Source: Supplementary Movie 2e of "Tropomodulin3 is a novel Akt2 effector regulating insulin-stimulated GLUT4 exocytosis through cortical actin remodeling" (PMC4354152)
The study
The authors use cultured mouse 3T3-L1 adipocytes to ask whether Tmod3, which caps the pointed ends of actin filaments, has a role in insulin signalling, actin organisation and delivery of the glucose transporter GLUT4 to the plasma membrane.

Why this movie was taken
It belongs to a set comparing control, knockdown and re-expression cells, each filmed with and without insulin. Here endogenous Tmod3 is knocked down by shRNA and replaced with shRNA-resistant Tmod3-S71A, in which serine 71 is changed to alanine and cannot be phosphorylated. This is the mock (no insulin) recording, after 2 h of serum starvation. Red is Lifeact-tdTomato, which labels F-actin. Imaging is live TIRF microscopy at 37 °C, showing only about the lowest 200 nm of the cell, next to the coverslip. Single panel; one image every 15 s for 30 min; no printed clock or scale bar.

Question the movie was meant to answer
How does F-actin at the cell edge and on the ventral surface behave over time in an unstimulated cell carrying Tmod3-S71A?

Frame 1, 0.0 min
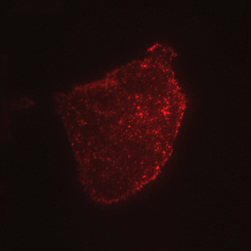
This adipocyte rests on the coverslip with a thin actin cortex beneath its ventral membrane, the layer GLUT4 vesicles must cross or engage to fuse. In fat cells generally, insulin acts through PI3K and Akt to remodel cortical actin and bring GLUT4 to the surface. Tmod3 caps the slow-growing pointed ends of filaments, usually together with tropomyosin, limiting subunit loss there and so helping to set filament length and stability. Here the only intended Tmod3 supply is S71A, which can still be tested for capping-related function but cannot receive phosphate at residue 71. Without insulin, this serum-starved cell gives the baseline for judging whether the mutant alters resting actin.

At the start, F-actin is organised mainly as many small Lifeact-positive puncta across the ventral cortex, densest toward one flank, with few obvious stress fibres. The puncta may be short branched assemblies at endocytic sites or small adhesions; Lifeact alone cannot tell. Actin also forms a beaded rim along the convex margin and a more continuous band along the opposite upper border. One narrow corner extends outward with an actin-rich tip, probably a small ruffle or protrusion, but a single frame cannot show whether it is advancing or retracting. No broad lamellipodium is evident.

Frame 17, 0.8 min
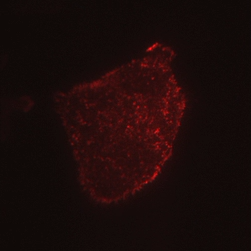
The resting ventral cortex is already turning over its actin, while the cell keeps its footprint. Within about 45 s, the brightest puncta in the central cluster and near the convex flank weaken or break up, and a new cluster brightens between them and the lower flank by about 0.6 min. About half of the discrete puncta keep their sites, so lifetimes are mixed. The sites that change fit short-lived, probably Arp2/3-branched assemblies, such as those at endocytic sites; those that hold could be small adhesions or slower structures. Without an endocytic or adhesion marker neither is settled. The whole cell's brightness steps down, up and down again by 10-20% over these images, probably an illumination or focus effect, so the local gains are stronger evidence of assembly than the losses are of disassembly.

The margin holds its position. The protruding corner keeps its actin-rich tip, slightly brighter on one side, without clear advance. Cortical remodelling therefore does not need added insulin, nor, as far as the knockdown is complete, phosphorylation of Tmod3 at S71, although this cell alone cannot show whether its rate is normal.

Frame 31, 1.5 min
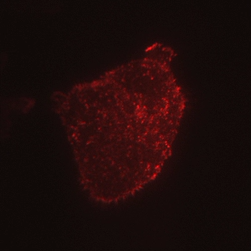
The S71A cell keeps redistributing ventral F-actin in patches. The cluster that formed earlier near the lower flank stays strong until about 1.1 min, then breaks into scattered puncta by 1.5 min, while a dense group brightens in the central cortex and puncta appear just inside the lower convex edge. Loss in one patch alongside gain in another argues for local assembly and disassembly rather than focus drift or bleaching. Neighbouring puncta brighten together, so nearby nucleation sites may share a regional signal, perhaps phosphoinositides or Rho-family GTPases acting on Arp2/3; coincident independent sites remain possible.

The edge is now slightly active too. The upper left corner puts out a faint, actin-rimmed loop, clearest at 1.5 min, probably a small ruffle or membrane fold, and the band along the upper border becomes more beaded. The protruding corner keeps its bright actin bar with little displacement, and the cell still does not spread, so this remodelling stays local without insulin.

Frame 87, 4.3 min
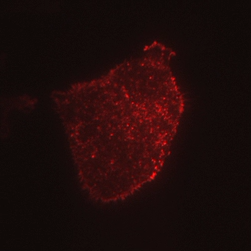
The S71A cell keeps one region of its ventral cortex rich in F-actin while the puncta within it come and go. The dense central group seen at 1.5 min stays recognisable through 3.8 min, but its pattern of puncta differs at each time point, and by 4.3 min it has spread into a looser field reaching toward the convex flank. Only about a third of the discrete puncta at 1.5 min still mark the same sites at 4.3 min. A zone that outlasts its parts suggests sustained local nucleation, probably from a membrane or signalling domain, with faster filament turnover. A short row of puncta also forms above this zone by about 3.4 min and persists, so some assemblies are more stable or line up along a shared structure. The whole cell brightens by about 9% in the last step to 4.3 min, so the changed pattern, rather than the stronger signal, is the evidence for assembly.

At the edge, the protruding corner's solid actin bar thins into a beaded rim without advancing, and the upper left loop collapses into a small pointed corner. These are local rearrangements, with no net spreading in the unstimulated cell.

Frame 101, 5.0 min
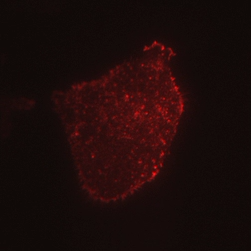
The S71A cell rearranges its central and convex-flank F-actin with at most a small net loss. About half of the discrete puncta change site between 4.3 and 5.0 min, much as in the first 45 s, so assembly nearly keeps pace with disassembly. The field looks sparser by 5.0 min, with a small central group and scattered spots standing out, but the whole cell dims by about 14% over the same time, which is more likely focus or illumination. Relative to the rest of the cell the field falls only about 5%. Actin at the protruding corner holds up or brightens, and new puncta appear inside the lower convex edge by 4.8 min, so the remaining change is local remodelling.

The row of puncta above the field shrinks to essentially one spot by 4.5 min, so most of it was less stable than I suggested. A punctum near the lower left flank and several along the lower convex edge last throughout, and these are better candidates for adhesions. A faint short streak below the centre and another near the convex flank become clear by 5.0 min, perhaps small bundles exposed as neighbouring puncta clear.

The corner's beaded rim rejoins into a more continuous, kinked band without advancing, consistent with local actin reassembly rather than protrusion.

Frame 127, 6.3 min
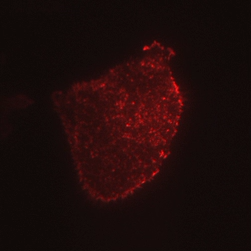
The S71A cell first thins and then rebuilds its ventral F-actin field, a temporary swing in turnover rather than a sustained loss. Compared with the opposite flank, the central-to-convex zone drops about 7% further by 5.3-6.0 min and recovers at 6.3 min, with about half of its puncta now at different sites. The whole cell is also about 12% brighter at 6.3 min than in the image before, so the refilling is smaller than it looks. A zone that recovers with partly new puncta fits a lasting nucleation-prone domain whose filaments turn over. The bright spot above the field fades after about 5.9 min while a looser cluster forms beside it.

The lower left punctum dims by about half at 6.1-6.3 min, and several puncta inside the lower convex edge disappear, although at least one there holds. Some of these sites therefore exchange their actin, but they are not all short-lived. The streak near the convex flank is lost by about 5.9 min, whereas the one below the centre remains, though beaded.

F-actin strengthens along the upper convex margin from about 5.6 min, and a cluster with a tiny outward spur brightens lower down by 6.3 min, perhaps a small protrusion. The protruding corner concentrates actin at one end of its rim without advancing, so edge assembly still produces no net spreading.

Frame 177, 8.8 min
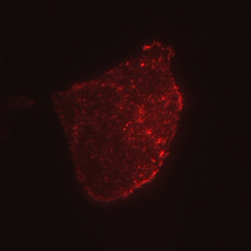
The S71A cell shifts its ventral F-actin from a broad field into fewer, denser assemblies nearer the lower convex flank. By 8.8 min the dispersed puncta have given way to a compact central group, a short curved chain beside it and two clusters closer to the edge, both evident from about 8.4 min. The field also looks thinner around 7.0-7.2 min, but the whole cell dims then and recovers at 7.5 min, so that dip is probably focus or illumination rather than disassembly. The zone's share of the actin does not fall over the interval; the actin is gathered more tightly. The nucleation-prone zone thus persists, but its active sites move within it. The chain may be puncta along a shared filament or membrane fold.

The cluster with the spur stays in place for the whole 2.5 min without extending, so it now looks more like an anchored actin patch, possibly adhesion-linked, than the protrusion I suggested. The streak below the centre is lost, so it was not a lasting bundle.

F-actin along the lower convex margin joins into a more continuous band, while the upper part of that margin weakens. The protruding corner rearranges its rim without advancing, and the unstimulated cell keeps its footprint.

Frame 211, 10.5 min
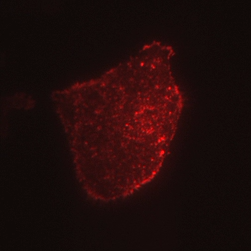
The S71A cell's ventral nucleation zone opens from compact clusters into a broader field over the second half of the interval. The central group and the cluster below it are distinct to about 9.8 min, are more diffuse by 10.2 min, and by 10.5 min lie within an area of many separate puncta with a short curved row along its upper side. The final step looks like a sudden gain, but the whole cell brightens by about 16% in it, most puncta keep their sites and the zone gains only 2-3% relative to the rest. The spread is therefore better read as gradual redistribution of assembly sites, perhaps Arp2/3-driven, than as a burst within 15 s. The arc could be actin around a membrane domain or organelle, but it has only just appeared.

The earlier curved chain breaks up by about 9.7 min, leaving one or two puncta, so it was not a durable filament. The two clusters near the lower convex edge stay put throughout, strengthening the case for anchored patches there.

The protruding corner thins the dense actin at one end of its rim without advancing or retracting. A faint neighbouring cell's process broadens meanwhile, so the fixed footprint is this cell's own behaviour, not a general arrest of edge movement.

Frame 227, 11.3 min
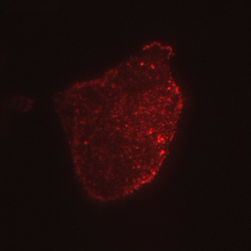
The S71A cell keeps its ventral nucleation zone active but spreads the actin more evenly, through many small puncta. The curved row over the zone weakens by 10.8 min and is lost as a continuous structure by 11.1 min, so it was probably a brief alignment of assembly sites rather than actin around a stable organelle. By 11.3 min fine puncta extend from the centre to the convex flank, while the cortex between this zone and the protruding corner has largely cleared. This contrast suggests that local signals or membrane composition restrict where filaments nucleate.

Longer-lived assemblies coexist with this turnover. The two clusters near the lower convex edge and a pair of puncta behind the protruding corner stay in place, perhaps adhesion-linked, and a punctum near the left flank strengthens by 11.1 min.

At the edge, the protruding corner's rim becomes thinner and more continuous without advancing, and the upper left corner loses F-actin. The unstimulated cell still does not spread.

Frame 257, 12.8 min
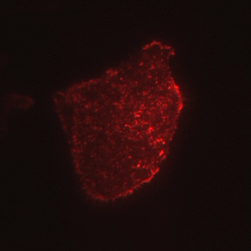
The S71A cell redistributes its ventral F-actin again, gathering part of the fine central field into a looser cluster. That cluster grows around one or two puncta bright at 11.6-11.8 min and becomes an irregular group by 12.6-12.8 min, suggesting that new filaments form preferentially near existing sites, though chance neighbours would look similar. The cortex toward the protruding corner, largely clear at 11.3 min, regains scattered puncta by 12.8 min, so the nucleation boundary I described is not fixed.

The pair behind that corner dims to about half by 12.1 min, yet both puncta remain faintly in place at 12.8 min, so this site loses actin without being dismantled and is still a candidate for a slower, perhaps adhesion-linked structure. The left-flank punctum is gone by about 12 min and was not durable. Near the lower convex edge, one cluster stays compact while the other loosens into separate puncta in place, so even anchored patches exchange actin. Another small group brightens just inside this edge.

F-actin strengthens along the upper convex margin, and a patch on the upper border persists from about 12.3 min. Neither produces spreading without insulin.

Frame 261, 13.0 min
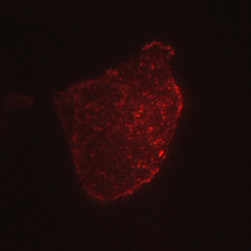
The S71A cell keeps most of its ventral F-actin pattern over what is effectively one 15 s step. About three quarters of the discrete puncta hold their sites. The whole cell dims by about 14%, so the apparent thinning of the looser central cluster is mostly focus or illumination; relative to the rest of the cell this zone is unchanged. Closer to the convex flank, a short line of puncta becomes distinct. Such alignments have broken up before, so I would not yet read this one as a filament.

Against that dimming, the compact patch near the lower convex edge stays as bright as before, strengthening the case for an anchored, possibly adhesion-linked assembly with slower net turnover than its neighbours. The small group just inside this edge loses its dominant punctum and becomes a row of weaker ones, so it behaves more like the short-lived sites. The protruding corner's rim becomes more continuous without advancing, and the margin does not move.

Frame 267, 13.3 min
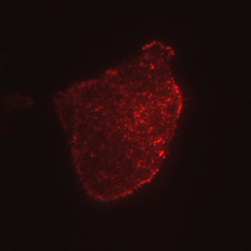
The S71A cell rearranges its central ventral puncta again within effectively one 15 s step, with little net gain of F-actin. The whole cell brightens by about 14%, so the zone looks refilled, but relative to the rest of the cell it gains only 1-2%. The dimming at 13.0 min and this recovery are thus best read as focus or illumination. Turnover is still real, because only a little over half of the discrete puncta keep their sites, small ones gather around and below the pair that was brightest at 13.0 min, and the line of puncta near the convex flank becomes less distinct as its surroundings brighten. Gathering around the pair would fit assembly near existing sites.

The looser of the two clusters near the lower convex edge draws back into a denser patch. Its compact neighbour changes shape in place, so even this anchored site remodels its actin. Behind the protruding corner one punctum brightens, while the corner's rim becomes more beaded and holds its position. Cortical assembly is thus still uncoupled from spreading in this unstimulated cell.

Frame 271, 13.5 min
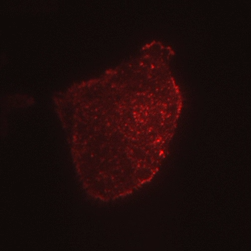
The S71A cell breaks its central ventral actin into smaller, more separate assemblies within effectively one 15 s step, while the zone itself stays in place. The irregular central cluster becomes a rough ring of fine puncta, fitting rapid exchange among neighbouring sites. I would not infer a ring-shaped structure from one frame, and the finer, dimmer signal may partly reflect a small focus change.

Puncta also line up again just inside the convex flank, roughly where the earlier row broke up. The row I called lost at 13.3 min may therefore mark sites that fire repeatedly, or had only blurred into brighter surroundings.

Near the lower convex edge, the looser cluster shrinks to one dominant punctum, so its condensation was brief, whereas its compact neighbour persists and remains the better anchored-patch candidate. F-actin along the upper convex margin thins, but neither this margin nor the protruding corner shifts, so the resting footprint holds.

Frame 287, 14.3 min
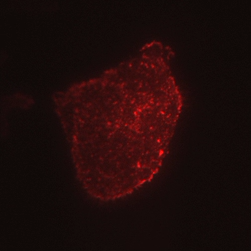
The S71A cell reorganises its central ventral actin over about 45 s, and the rough ring of fine puncta does not survive. From 13.8 min puncta on its upper side merge and brighten, and by 14.0 min they form a dense oblique cluster while the lower arc loses definition. By 14.3 min an irregular band runs from there toward the convex flank. This supports reading the ring as a passing arrangement of assembly sites.

Inside the lower convex edge, a patch brightens by 13.8 min and is still bright at 14.3 min, suggesting sustained local assembly, perhaps at a new adhesion or endocytic site. The compact patch nearby also persists. The row along the convex flank holds until about 14.2 min, then is largely reduced to one elongated punctum, so its sites outlast one step but are not durable.

Puncta also repopulate the cortex behind the protruding corner by 14.3 min, as one side of the corner's rim fragments. The corner still does not advance, so assembly there is not driving protrusion.

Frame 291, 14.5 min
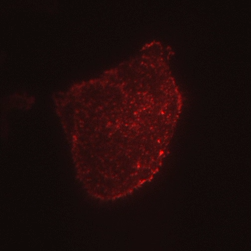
The S71A cell loosens its central F-actin grouping slightly within effectively one 15 s step. The irregular band at 14.3 min loses definition in its dense cluster and lower arm, leaving a thin oblique row of puncta among many fine, separate ones. Most puncta hold their sites, though, and the whole cell dims by about 16%, probably focus or illumination; relative to the rest the zone falls only about 3%. The grouping is therefore fading, as expected if each assembly depends on continued nucleation, but this step is not a wholesale loss. Puncta behind the protruding corner dim by up to about half, while the pair there stays detectable.

Against the dimming, the compact patch near the lower convex edge, a smaller punctum just above it and the left-flank punctum hold up well, consistent with slower net turnover. The patch further inside that edge also keeps its strength relative to the cell, so sustained assembly there remains possible. The elongated punctum by the convex flank becomes more compact in place. Neither the margin nor the protruding corner moves.

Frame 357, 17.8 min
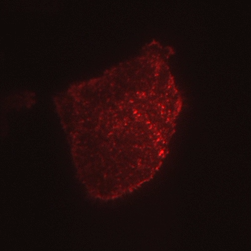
The S71A cell shifts its strongest ventral F-actin assembly from the dispersed central field toward the convex flank, while some sites within that field prove longer-lived than most. One central site, bright at 14.5 min, is dim at 15.1 min, is a strong pair at 16.1-16.7 min, and is still present at 17.8 min. That fits repeated nucleation at a local platform, although a slowly exchanging assembly could look similar. Nearby curved groups at 16.1-16.7 min do not last.

Puncta gather above the compact lower-edge patch by 17.2 min, then form an oblique row from the central pair to this patch by 17.8 min. The row may follow a membrane fold or cortical filament, but it is new and earlier alignments dissolved. The compact patch loosens yet holds its place, remaining the best anchored-site candidate. The patch further inside the edge disperses, and the left-flank punctum fades early, so neither was durable.

The protruding corner's rim thins to a point and a small loop closes beside it, probably minor ruffling, without net spreading.

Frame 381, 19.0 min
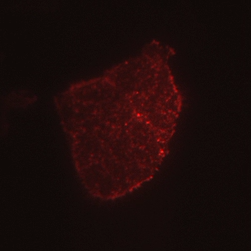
The S71A cell lets much of its ventral punctate F-actin disassemble over about 70 s, while a few sites along the oblique row outlast their neighbours. The central pair strengthens at 18.4 min, then narrows to essentially one punctum by 18.6 min. The row stays traceable through 18.8 min, longer than most earlier alignments, so a shared membrane fold or cortical filament is more plausible, but by 19.0 min only separate puncta and a faint trace remain. The compact lower-edge patch shrinks in place, still the best anchored-site candidate.

Puncta inside the convex flank and behind the protruding corner fade. Focus or bleaching may add to this, but the marginal actin largely holds up, so net ventral disassembly is likely.

Along the upper border, actin forms a smoother band, and a short oblique streak extends inward from it by 18.8-19.0 min, probably a small fold or bundle. The loop beside the corner breaks into spots, consistent with transient ruffling, and the footprint holds.

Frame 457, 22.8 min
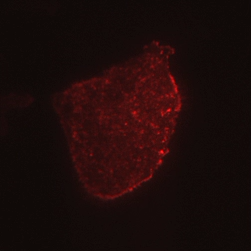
The S71A cell partly refills its central-to-convex ventral zone with F-actin puncta by 20.2-20.9 min. The disassembly at 19.0 min was thus not simply continued, but the zone's signal relative to the opposite flank regains only about a third of what it lost, and the field thins again from about 22.1 min. The oblique row is no longer traceable as a line by 19.7 min, weakening my suggestion of a shared fold or filament. A central site near the old pair stays recognisable while its puncta change, becoming a short oblique group at 21.6 min, as expected of a local nucleation platform that outlasts its filaments.

Just inside the convex flank, puncta clustered since 20.9 min give way to a short, jagged streak by 22.8 min, perhaps merged assemblies or a small fold. The compact lower-edge patch persists with its spur, still the best anchored-site candidate, and a second patch brightens below it.

F-actin also condenses into continuous bands along the upper and lower convex margins, while the upper border's band weakens and its inward streak fades. The protruding corner's rim re-forms as a beaded loop. This edge assembly again produces no net spreading.

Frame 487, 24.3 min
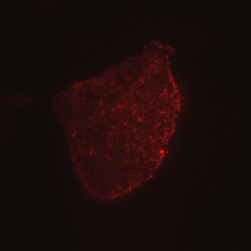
The S71A cell converts its few bright ventral assemblies into a finer, more even field of F-actin puncta. The jagged streak inside the convex flank fragments within about 30 s and is no longer distinct by 23.6 min, so it was a brief grouping rather than a lasting fold. The central site narrows to one punctum by 23.6-23.8 min, then fades by 24.1 min as another appears slightly below it. This favours assembly shifting within the zone over a fixed platform, as I had suggested, though a moving assembly could look similar.

The compact lower-edge patch stays bright while its spur shrinks to a small spot and the second patch below it fades. Its core therefore outlasts its surroundings, which fits a stabilised, possibly adhesion-linked site.

The upper and lower convex bands thin and become beaded, so their condensation was temporary. Slight dimming may contribute, but the bright patch argues against focus loss alone. The corner outlines soften into faint loops, and the cell does not spread.

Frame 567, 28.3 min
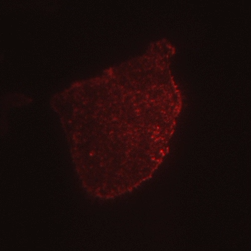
The S71A cell shifts its strongest ventral F-actin assembly toward the convex flank, in two steps. Puncta first build up inside the upper flank by 25.6-26.3 min and then weaken. A second group strengthens lower down, above the long-lived patch, and is the densest assembly by 28.3 min while the central field becomes fine and dim. This favours nucleation moving within the zone; general dimming may exaggerate the central loss.

The compact lower-edge patch keeps its bright core through 26.9 min, then loses about half of its strength by 28.0-28.3 min as several smaller puncta appear around and just below it. A weaker core stays at the same point throughout. The core I called stabilised therefore also exchanges its actin, although the site stays active, perhaps through a lasting adhesion or membrane signal.

A small actin-rich bump forms on the upper border by 26.9 min and persists, probably a local ruffle. The protruding corner's loops become one rounded, beaded lobe that bulges only slightly, while the side that once carried the solid actin bar draws in, so the corner narrows rather than advances. These remain minor edge movements, without overall spreading in the absence of insulin.

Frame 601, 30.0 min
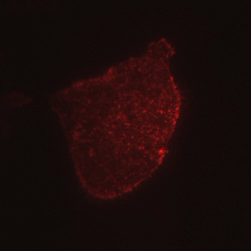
The S71A cell ends the recording by returning its convex-flank actin to a finer, wider field, while its long-lived lower-edge site rebuilds a bright core. The dense group above that site holds to about 29.1 min, then disperses into small puncta by 30.0 min as the central field partly refills, so the shift toward the flank was another temporary swing. The lower-edge site gathers back into one dominant patch, regaining most of its strength and its outward spur by 30.0 min. Its weakening at 28.3 min was therefore remodelling, and renewed assembly at one place fits a lasting, perhaps adhesion-linked, nucleation platform. The lower left punctum fades into a faint loop.

F-actin strengthens along the middle convex margin and weakens lower down. The protruding lobe loses interior puncta but keeps its rim, and the upper-border bump softens in place. Over 30 min, this unstimulated cell thus shows continual cortical turnover without net spreading; its footprint ends about 3% smaller. Whether S71A alters that baseline or the insulin response requires the companion movies.

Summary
This adipocyte's ventral cortex is a thin F-actin layer in continual local assembly and disassembly. Tmod3 normally caps filament pointed ends; here the intended supply is S71A. Lifeact-positive puncta, probably short branched assemblies, concentrate in a central-to-convex zone at 0.0 min. About two thirds keep their site for 15 s and half for 45 s, while a minority last many minutes. Within the zone F-actin shifts by roughly 10%: slightly thinner at 5-6 min, richest at about 8-12 min and gathered into clusters at 8.8, partly lost with the dissolving oblique row at 19.0, and only partly regained afterwards. It leans toward the convex flank by 28.3 min and is fine and dispersed at 30.0 min. The whole cell's brightness also alternates by about 9% from one image to the next, probably an illumination or focus effect, so single 15 s gains and losses of signal are not evidence of actin change.

One site near the lower convex edge is evident from 6.3 min, weakens by about half at 28.0-28.3 min and is largely restored by 30.0 min. Actin at the margin alternates between beads and continuous bands. The protruding corner changes from an actin-rich bar to a narrower, rounded lobe. Punctum contrast falls by nearly a fifth over 30 min, and by a similar or slightly smaller amount in the unstimulated scrambled-control movie, so bleaching or focus may explain much of it.

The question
The movie answers the descriptive question clearly for this one cell. Without insulin, ventral F-actin turns over as puncta lasting from under 15 s to many minutes within a lasting zone (0.0, 6.3, 13.0, 17.8 and 30.0 min), and marginal actin remodels without a broad lamellipodium or net spreading. Apart from slow drift and reshaping of the corner, the footprint changes only by about -3%.

The movie only partly serves the larger study. It shows that resting remodelling does not require added insulin or, as far as the knockdown is complete, phosphorylation at S71. That residue is the Akt2 site reported for insulin-stimulated cells [PMC8095187]. In the companion movies, one cell each, the unstimulated scrambled-control pattern changes at a similar rate and its footprint also shrinks about 3%, while the insulin-treated control and S71A cells grow about 4% and 2%. Single cells cannot show whether S71A turnover is normal, whether S71A rescues the knockdown, or how it alters the insulin response. The movie does not report GLUT4.

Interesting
1. The lower-edge site keeps or renews its actin while most nearby puncta dissolve, and a pair of puncta behind the protruding corner also lasts for much of the first 17 min. These could be adhesions, signalling platforms or flat clathrin plaques, which in other cells carry adhesion machinery and branched actin [PMC5511353]. I am confident that the sites persist, but unsure what they are. Co-imaging paxillin and clathrin, with photobleaching of Lifeact and labelled actin, would help separate these possibilities.

2. Puncta favour the central-to-convex cortex, suggesting regional control of nucleation, perhaps by phosphoinositides or Rho-family GTPases. The asymmetry is clear, with about 1.7-2 times the signal of the opposite flank throughout. Coordinated timing is not established, because most of the apparent collective brightening follows the whole-cell flicker. Focus-locked imaging with a membrane marker and lipid or Rac/Cdc42 sensors, plus Arp2/3 inhibition, could test this.

3. Actin bands and corner rims form without sustained advance, so edge assembly is uncoupled from spreading. Membrane tension, retrograde flow or strong contractility could balance assembly. I am fairly sure of the uncoupling, but the mechanism is a guess. Faster actin-speckle imaging would measure flow, and myosin inhibition or tension measurements would test the balance, with several control and wild-type Tmod3 cells showing whether S71A matters.

